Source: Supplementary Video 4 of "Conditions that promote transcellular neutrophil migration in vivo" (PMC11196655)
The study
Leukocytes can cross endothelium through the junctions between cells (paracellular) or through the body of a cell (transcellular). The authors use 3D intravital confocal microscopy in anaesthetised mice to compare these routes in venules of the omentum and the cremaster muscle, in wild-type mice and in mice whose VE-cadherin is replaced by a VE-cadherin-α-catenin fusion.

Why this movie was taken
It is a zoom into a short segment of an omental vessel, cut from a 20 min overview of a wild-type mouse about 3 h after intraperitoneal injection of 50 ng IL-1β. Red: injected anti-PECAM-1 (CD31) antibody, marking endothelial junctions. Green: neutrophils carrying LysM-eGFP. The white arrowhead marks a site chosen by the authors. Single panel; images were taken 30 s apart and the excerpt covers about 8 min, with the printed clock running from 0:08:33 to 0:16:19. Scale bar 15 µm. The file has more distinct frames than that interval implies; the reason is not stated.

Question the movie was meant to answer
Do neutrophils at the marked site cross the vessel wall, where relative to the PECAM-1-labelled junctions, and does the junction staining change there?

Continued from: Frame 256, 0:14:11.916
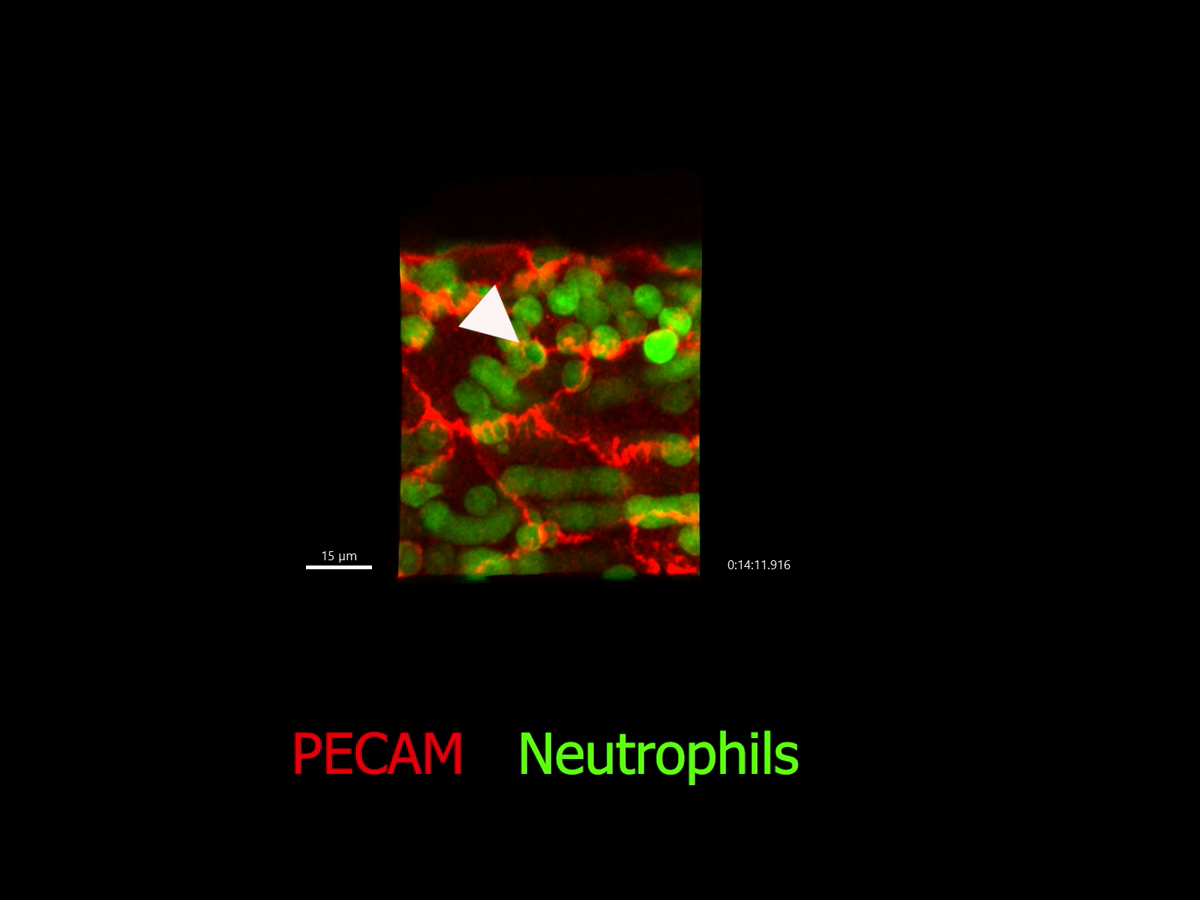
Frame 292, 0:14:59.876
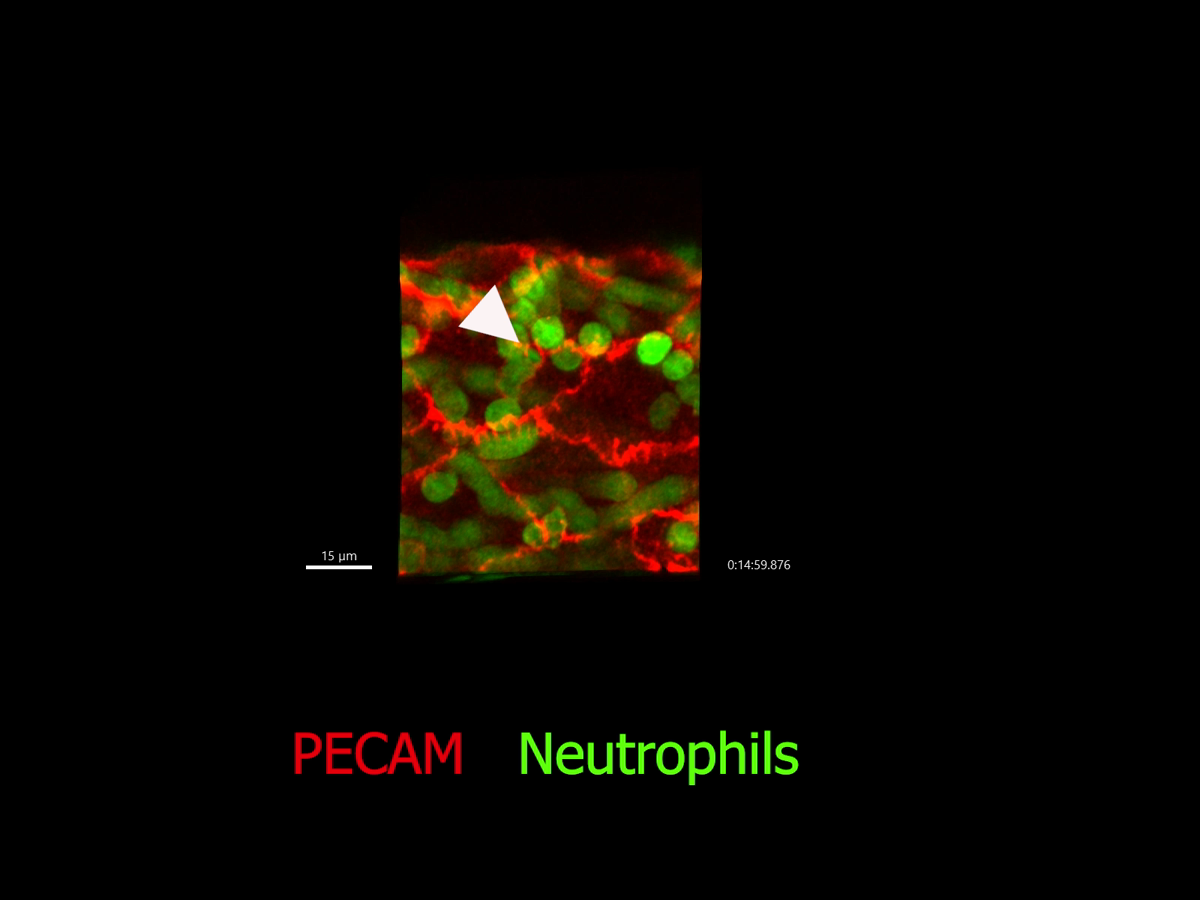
The neutrophil in the marked opening is probably moving on through the wall as the pore narrows around what remains. Across two stack refreshes (probably about a minute), the neutrophil core within the ring shrinks from about 4 to 2–3 µm, while the dim signal beside it lengthens, already by the first refresh, into a body about 10 µm long extending away from the labelled border. Faint PECAM-1 now outlines this body on both flanks and meets at its tip. Most rounded neutrophils in the vessel have no such outline, so it suggests a cell pressed under the endothelium; whether the label is on endothelial membrane or on the neutrophil itself cannot be told. Depth is not resolved here.

The pore now looks dynamic. At the three-cell corner, the ringed profile has also grown while the round neutrophil over the gap has become smaller, as expected if the cell's contents are passing through. On the branching border, the flanking neutrophil has left a continuous junction, supporting contact without crossing. A very bright neutrophil on the marked border, seen since about 12:10, keeps creeping toward the site by about 1 µm per stack, so it is crawling slowly.

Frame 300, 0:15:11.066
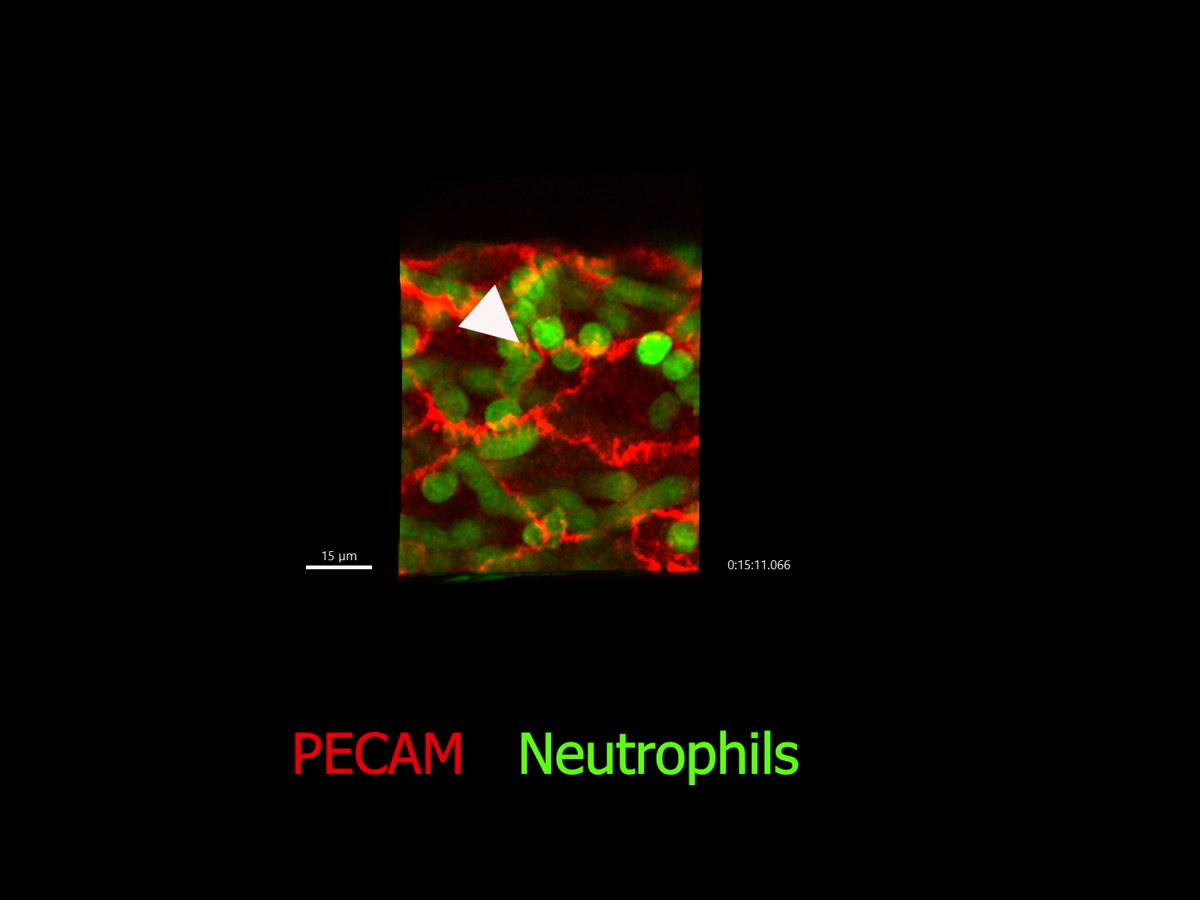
Neither the neutrophils nor the endothelial borders visibly change over these 11 s. Even the blurred lumenal cells keep their exact outlines, so this is almost certainly one stack held while the clock runs. The case that the marked neutrophil is moving on therefore rests on the stacks before it, in which the opening narrowed step by step and the outlined body lengthened, and closure has not yet been seen.

The held stack does offer a comparison. At the three-cell corner farther across the vessel, two small neutrophil profiles flank a bright PECAM-1 line: a round one over a gap, and one inside a thin, beaded outline. The arrangement resembles the marked site and has been building over several stacks, so one cell straddling the parted corner is the better reading, although two cells touching it from either side could look similar. Because neutrophils also carry PECAM-1, some of each outline could be antibody on the cell itself. At the marked site the pore's place on the border favours a junctional route; complete passage remains unproven.

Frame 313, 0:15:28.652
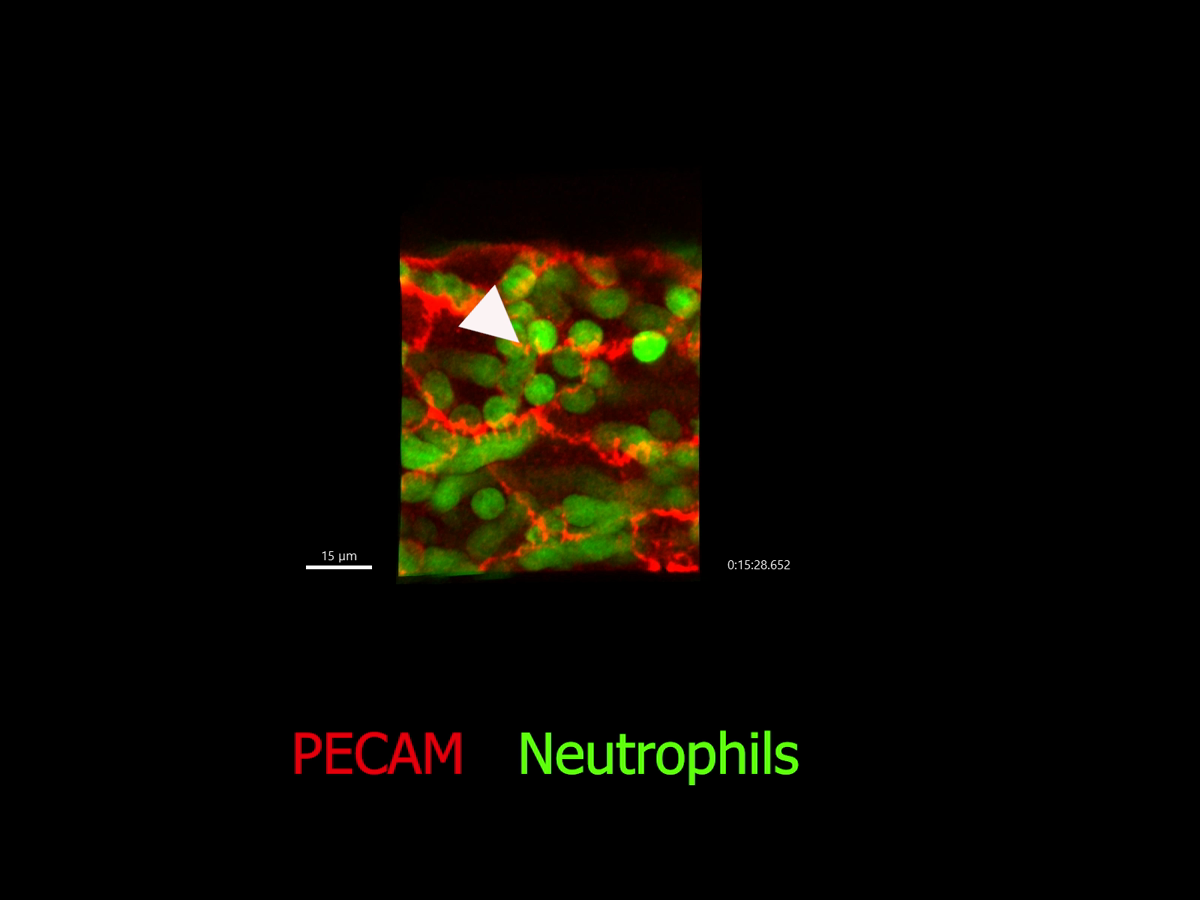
The neutrophil at the marked site has probably cleared most of the opening, and the endothelium is closing behind it. With the stack refreshed (so probably about 30 s on), the core inside the ring is no longer distinct, and the open oval has shrunk to a slit about 2 µm wide or less between two PECAM-1 prongs, in the same place on the border where the gap first appeared. The dim, elongated body keeps its place while many surrounding cells change, with faint PECAM-1 still outlining both flanks. A cell now lying under the endothelium, sheltered from flow, would behave this way. Because the slit is still visible, the junction is not yet fully resealed. The route remains most probably junctional.

At the three-cell corner farther across, the round neutrophil profile has shrunk further while the outlined one persists, so a second crossing is probable there. New bright cells and streaks show continued lumenal supply.

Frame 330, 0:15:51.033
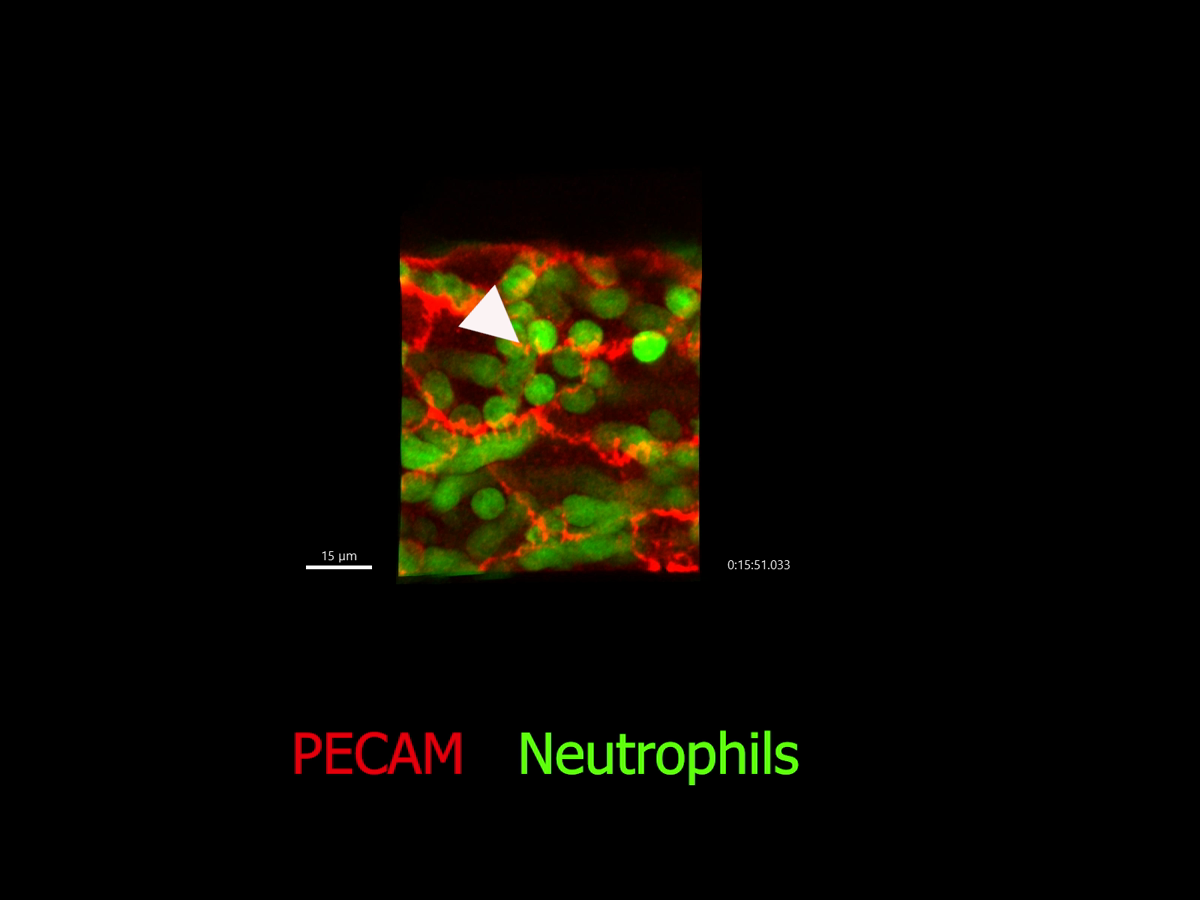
Neither the neutrophils nor the endothelial borders visibly change over these 22 s. The blurred cells along the vessel axis, probably moving through the lumen, keep their exact outlines, so this is almost certainly one stack held while the clock runs. The slit left at the marked site has therefore been sampled only once, but it follows a pore that was already narrowing in the stacks before, so closure behind a departing neutrophil is the better reading.

The held stack does offer a comparison. On the toothed border's continuation, PECAM-1 overlies a neutrophil as a small, horseshoe-shaped patch about 4–5 µm across. It resembles a partial loop, but that stretch of border has kept the same scalloped pattern since the start, with no gap in it, so this is a neutrophil resting on an unchanged junction. The marked site differs because its line opened, widened and is now narrowing again. Full resealing is not yet shown.

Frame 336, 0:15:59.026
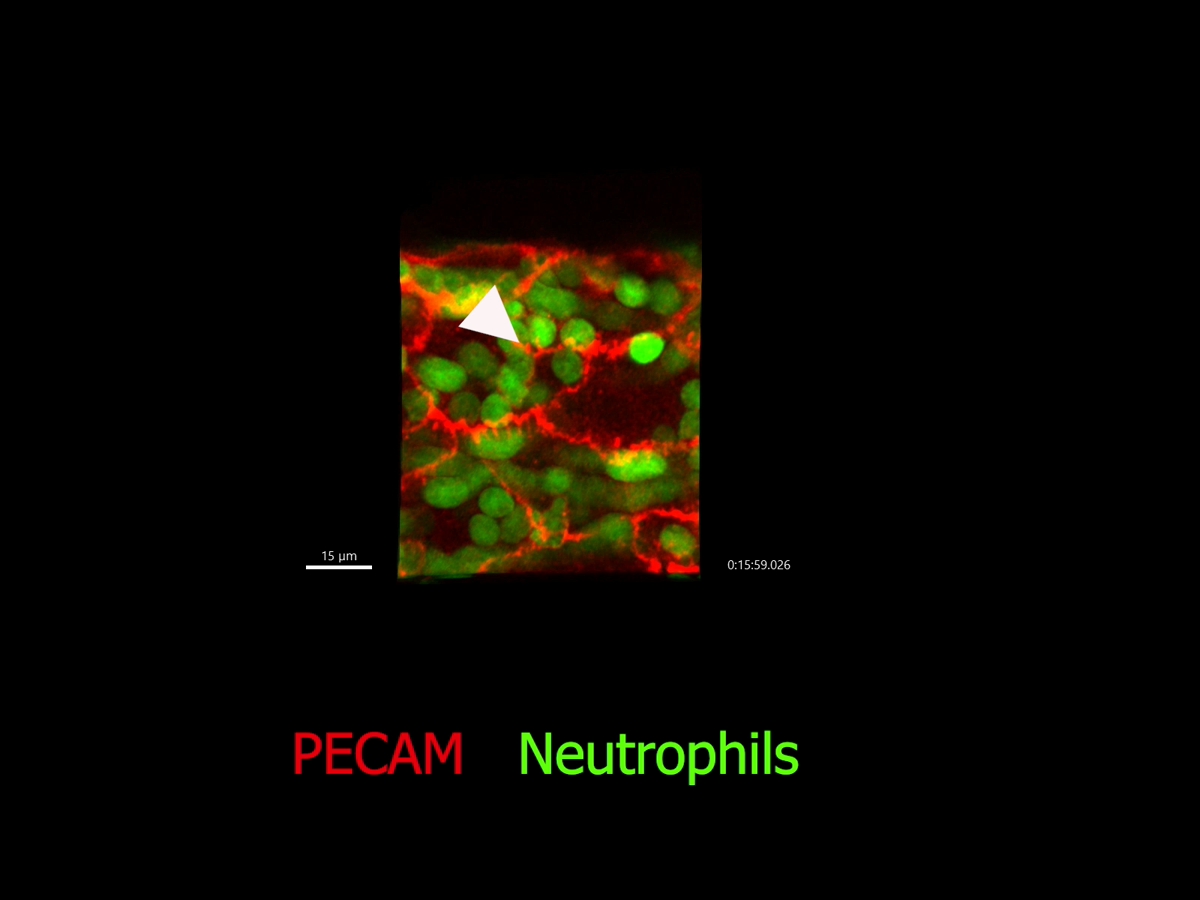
The endothelium at the marked site has closed behind the neutrophil. With the stack refreshed (so probably about 30 s on), the slit is gone, and PECAM-1 again runs as a continuous, pronged line along the border where the pore had been. The elongated body persists while several round cells beside it have gone, and faint PECAM-1 still outlines both its flanks, which meet about 12 µm from the border. Its signal is now stronger in the part away from the border, so the cell may be shifting its bulk away from the opening, although an overlapping neutrophil would look similar. Passage through the junction is now the better reading, but depth is still unresolved.

On the toothed border's continuation, a brighter, elongated neutrophil has replaced the earlier one over the same unchanged PECAM-1 pattern, so this remains contact without opening. At the three-cell corner farther across, the round profile is now barely visible while the outlined body has lengthened, so a second neutrophil has probably mostly crossed there.

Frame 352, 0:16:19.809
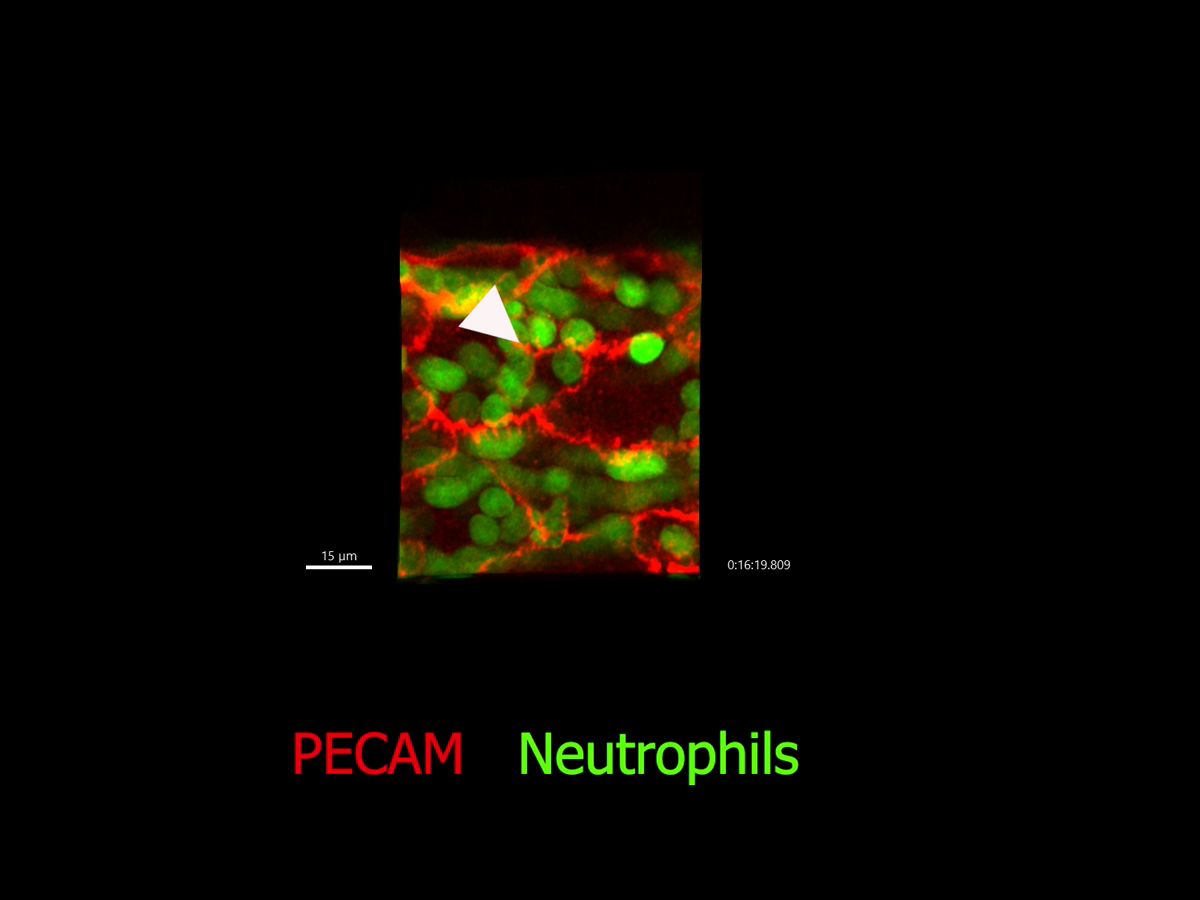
Neither the neutrophils nor the endothelial borders visibly change over these 21 s. Even the blurred lumenal cells stay fixed, so this is almost certainly one stack held to the end of the excerpt. Full closure at the marked site therefore rests on this one stack, preceded by one with only a slit, and the shift of the elongated cell's bulk on the same single stack.

Taken together, the marked neutrophil probably crossed the wall. A gap opened between two PECAM-1 prongs, widened into a ring about 5 µm across, narrowed and closed about 5 min later, close to the 6 min or so reported for crossing in IL-1β-stimulated cremaster venules [PMC4007766]. The pore lay on the border line, which ran on at both sides and then reformed, strongly favouring parted junctions. A transcellular pore touching the border cannot be wholly excluded, because depth is unresolved here and the cell was not followed unambiguously through crowded neighbours. A second neutrophil probably crossed at a three-cell corner. On other borders, neutrophils rested on or crawled along unchanged PECAM-1, so contact alone did not lead to visible opening.

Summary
IL-1β-inflamed venules display adhesion molecules and chemokines that capture neutrophils. The endothelium must then let them through and reseal. Here, from 8:33, some neutrophils lingered along PECAM-1-labelled borders while others were probably carried or rolled through the lumen, replaced at nearly every new stack. Pauses between refreshes were one stack held on display.

At the marked border, a neutrophil stayed under two PECAM-1 prongs until a narrow gap opened between them at about 10:35. The gap widened to a ring about 5 µm across by 12:45, with PECAM-1 inside it below the level of the endothelial surface. From about 13:19 a dim neutrophil body with a faint PECAM-1 edge emerged beside it and lengthened to about 10 µm by 14:59, while the pore narrowed. Only a slit remained at 15:28, and the border was continuous at 15:59. This sequence probably shows a neutrophil squeezing through the wall and the endothelium closing behind it, over about 5 min. Elsewhere most neutrophils touched or crawled along borders, including the toothed one, whose PECAM-1 pattern did not change.

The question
Largely answered. A neutrophil probably crossed at the marked site, and PECAM-1 staining clearly changed there: gap (10:35–11:38), ring (12:45–13:59), narrowing (14:31–14:59), slit (15:28), closed line (15:59–16:19). The pore formed on the line of the border, with the border continuing on both sides, so parted junctions are strongly favoured. The authors label this event paracellular, and in their transcellular example the hole opens within a cell's body, away from strong junction staining and without a bright rim. More than 90% of crossings in IL-1β-stimulated cremaster venules were also paracellular [PMC4007766]. Depth is unresolved in this view, and crowded neighbours prevented unbroken tracking, so arrival outside the endothelium was inferred from the sheltered, outlined body and not seen directly.

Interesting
1. A second neutrophil probably crosses at a three-cell corner farther across the vessel. It reaches the corner by about 10:04, a gap is visible by about 13:19, and from 13:59 a PECAM-1-outlined body grows on one side while the round cell on the other shrinks. This is fairly clear, though two adjacent cells are not excluded. Depth sections and a basement-membrane label would test it.

2. The marked border may be an exit hotspot. The authors' PECAM-only copy of these stacks shows another hole close by, hidden here by the arrowhead, from 8:33 until about 14:31, and a third, smaller one nearby. Repeated crossings at one junction are described in other venules [PMC8459396]. The holes are clear; that neutrophils used them is a guess. Following each hole with the neutrophil signal over longer times would test it.

3. One very bright neutrophil creeps along the marked border toward the site, about 7 µm from about 12:10 to 15:59 (roughly 2 µm/min, against about 10 µm/min reported for crawling [PMC4007766]). Brightness may reflect LysM promoter activity, hence maturity or activation, or simply depth. The slow creep is clear; any link to brightness is a guess. Tracking many cells by depth-corrected intensity, with maturity markers, would test it.

